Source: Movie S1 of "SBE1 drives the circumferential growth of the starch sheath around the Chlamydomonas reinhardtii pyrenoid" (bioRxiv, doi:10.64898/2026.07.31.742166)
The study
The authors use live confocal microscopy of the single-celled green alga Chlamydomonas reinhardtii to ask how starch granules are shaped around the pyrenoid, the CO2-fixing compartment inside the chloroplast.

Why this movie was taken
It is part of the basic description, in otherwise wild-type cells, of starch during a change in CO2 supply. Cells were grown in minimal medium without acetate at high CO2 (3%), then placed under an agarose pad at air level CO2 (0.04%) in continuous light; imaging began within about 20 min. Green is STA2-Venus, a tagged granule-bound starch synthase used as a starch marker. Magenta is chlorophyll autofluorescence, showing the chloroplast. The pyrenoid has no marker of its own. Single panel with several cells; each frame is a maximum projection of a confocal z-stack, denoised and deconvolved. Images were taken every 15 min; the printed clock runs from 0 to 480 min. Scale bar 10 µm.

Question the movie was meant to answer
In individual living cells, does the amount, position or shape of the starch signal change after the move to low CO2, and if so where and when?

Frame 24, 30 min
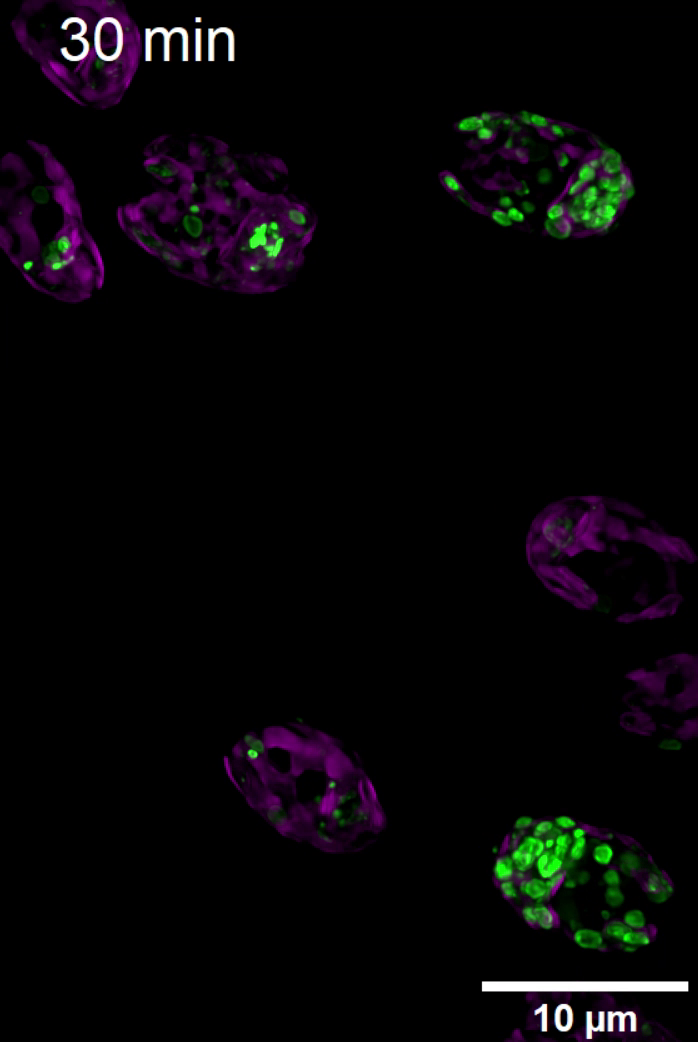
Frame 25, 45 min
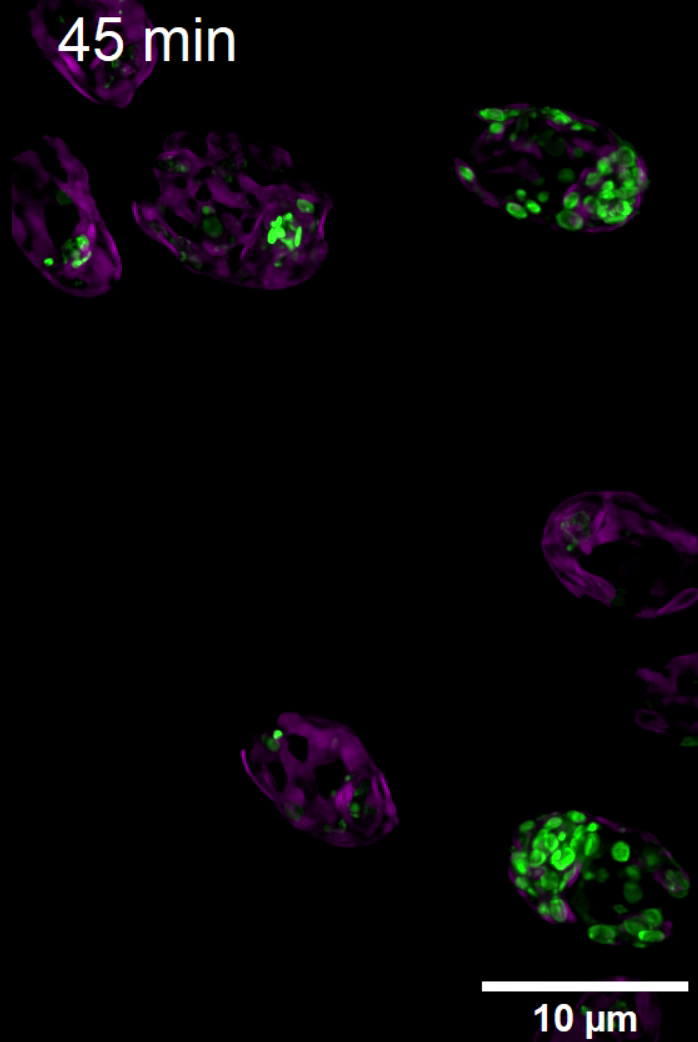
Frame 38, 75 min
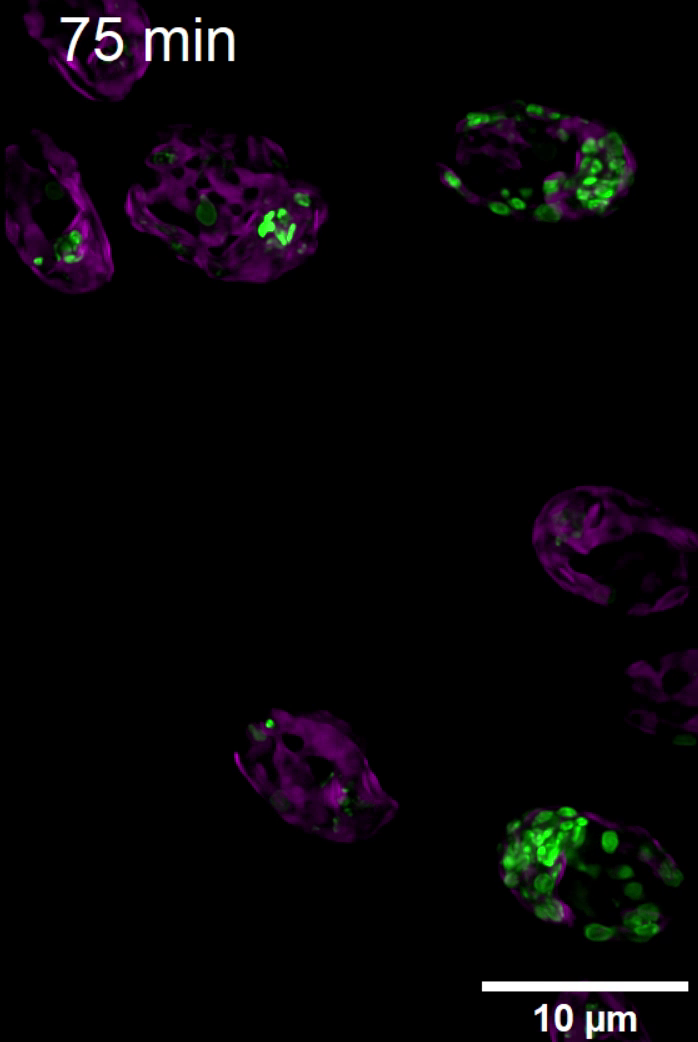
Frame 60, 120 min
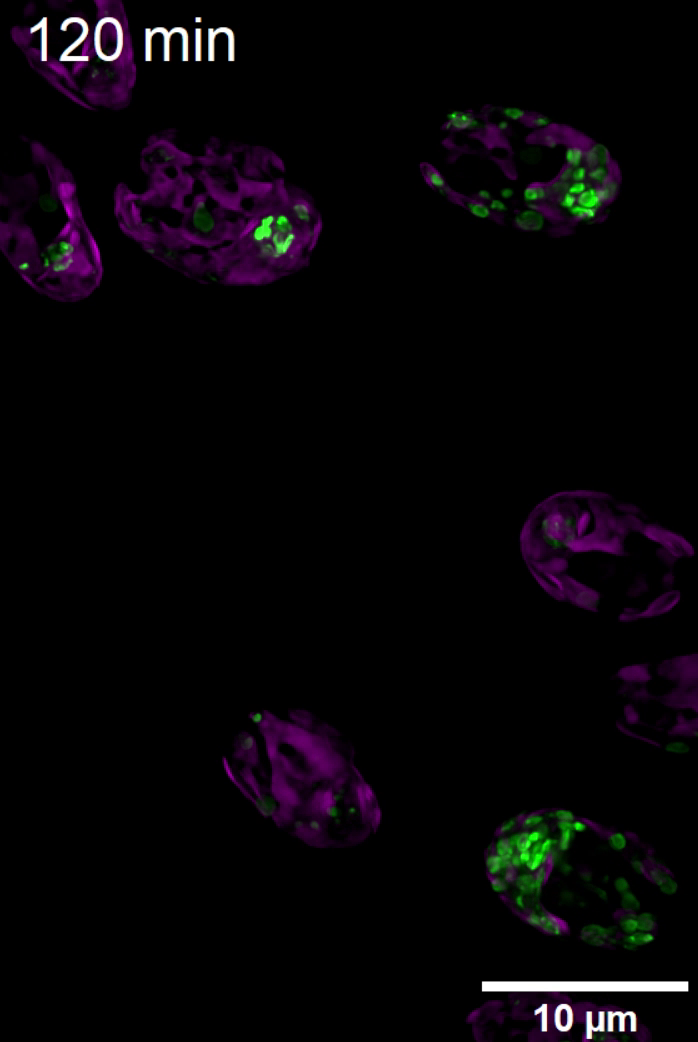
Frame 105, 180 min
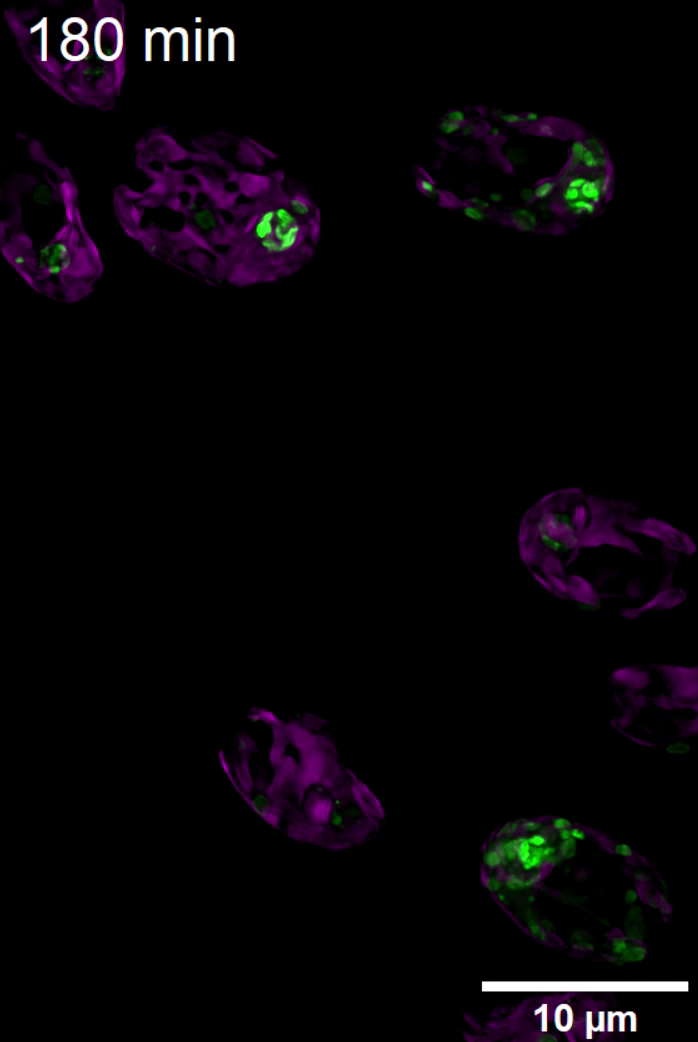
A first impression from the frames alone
New plates fill the gap between older basal pieces in place, with no granules seen arriving. Seen: several short bright pieces surround an open gap at 0-45 min. A dim patch appears in the gap at about 75 min, strengthens by 120 min and becomes a nearly closed seamed shell by 165-180 min, while the older pieces can still be recognised. Inference: the sheath is completed by local growth or new initiation at the matrix surface, with old pieces kept as parts of it, rather than by moving stromal granules in. Fifteen-minute sampling could miss fast movement.

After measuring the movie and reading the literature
Starch shell gaps fill in place around pyrenoid
In the one algal cell followed after a move to low CO2, a faint starch patch grows in a gap between older bright pieces until they look like a nearly closed shell, while one bright neighbouring granule fades where it is; the source paper already shows and arrowheads this same patch.

When Chlamydomonas is moved from high to low CO2 it surrounds its pyrenoid with curved starch plates. The first reader saw a gap between older pieces fill in place and inferred local growth rather than delivery of granules. The decisive tests (faster imaging, photoconvertible STA2, a Rubisco marker, z data for this cell) cannot be run on these files.

The filling is real for this one gap in one cell. I used one image per clock step and aligned the cluster, which turned by at most about 14 degrees. Mean gap signal was 21-28 display units at 0-45 min, about 53 at 75-135 min, and 105-137 at 165-225 min, a median 3.7-fold rise. Covered disc area rose from 0.54 to 0.97 by 210 min. Not all measurements agree: the gap falls to 101 and area to 0.82 at 240 min, a second dark sector shows no steady rise, and the older pieces are saturated.

Two details change. Faint objects lie at the gap's outer edge from the first image, so the patch may be a spreading seed rather than a new start. And 'no granules arriving' was testable for one neighbour only: it stays 1.52-1.59 um from the shell centre while its signal falls from 12293 to 2333 in 60 min. It fades rather than docks. Dimmer neighbours cannot be followed at 15 min sampling.

Filling repeats in 4 of 4 trackable pyrenoids in Movie S4, under a different light and CO2 regime. By eye, rings appear in Movies S7 and S6, though some clusters there stay granular, and the sbe1 clusters viewed in S5 stay granular. Movie S3 could not be followed gap by gap. Local growth is therefore the best explanation for this gap, about 80%. That growth is starch growth, and that it follows the matrix surface, is inferred. Full closure is not shown: electron micrographs at 4 h still have gaps between plates.

The source paper already has this. Fig. 1K-R is the same cell turned 180 degrees, with arrowheads on this patch labelled a growing starch plate. Its text describes gap filling by new growth or nearby nascent granules after division, and de novo plates between growing plates, with the caveat that they may have been too small to see or have moved. It concludes that sheath granules are retained or initiated at the matrix surface. SAGA1 and SAGA2 are proposed surface initiators. What remains is one granule's fading in one cell. The finding is sound in outline but ordinary.

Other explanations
1. A small nearby granule is incorporated (about 12%). For: faint objects at the gap edge at 0-60 min; the paper allows 'incorporation of nearby nascent starch granules' after division. Against: the only trackable neighbour does not approach; no inward track seen.
2. Rotation or tilt shows plates already present (about 5%). For: single projection, no z data for this cell. Against: pieces keep their in-plane order; covered area rises 0.54 to 0.97. Out-of-plane tilt is untested.
3. Focus, contrast, or tagged enzyme binding to starch already there (about 3%). Against focus: whole-cell z-stacks, and the gap rises while stroma falls in the same images. Enzyme redistribution without growth is untested here.
4. New plate against spreading seed: not separable in this movie.

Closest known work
PMC13484568 (the source preprint; I read about 24,000 of 66,846 characters plus targeted passages through its PDF): same cell, patch and reading, with the same caveat. PMC13167743 (passages opened): SAGA1/SAGA2 proposed to initiate starch at the matrix surface; wild-type perimeter coverage 51% at 3 h and 74% at 21 h in fixed cells; same idea of surface initiation, but I saw no single-cell gap filling in those passages. PMC12874041 (its preprint, not opened). Left as new: only the in-place fading of one bright neighbour in one cell, which fits the paper's general statement on stromal starch loss.

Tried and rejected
Docking of the bright lower-left neighbour: rejected for that one granule, distance constant at 1.52-1.59 um while it fades. Large in-plane rotation: rejected. Repeated frames as gradual change: excluded by one frame per clock step. My own statement that 390 min is missing: withdrawn. Growth of old pieces: not measurable because of saturation. 'Gap empty until 75 min': rejected, faint objects at its edge. A general 'all gaps fill steadily': rejected, the second dark sector does not. In the automatic S4 detection 6 of 10 objects were clock, scale bar or edge items and were discarded.

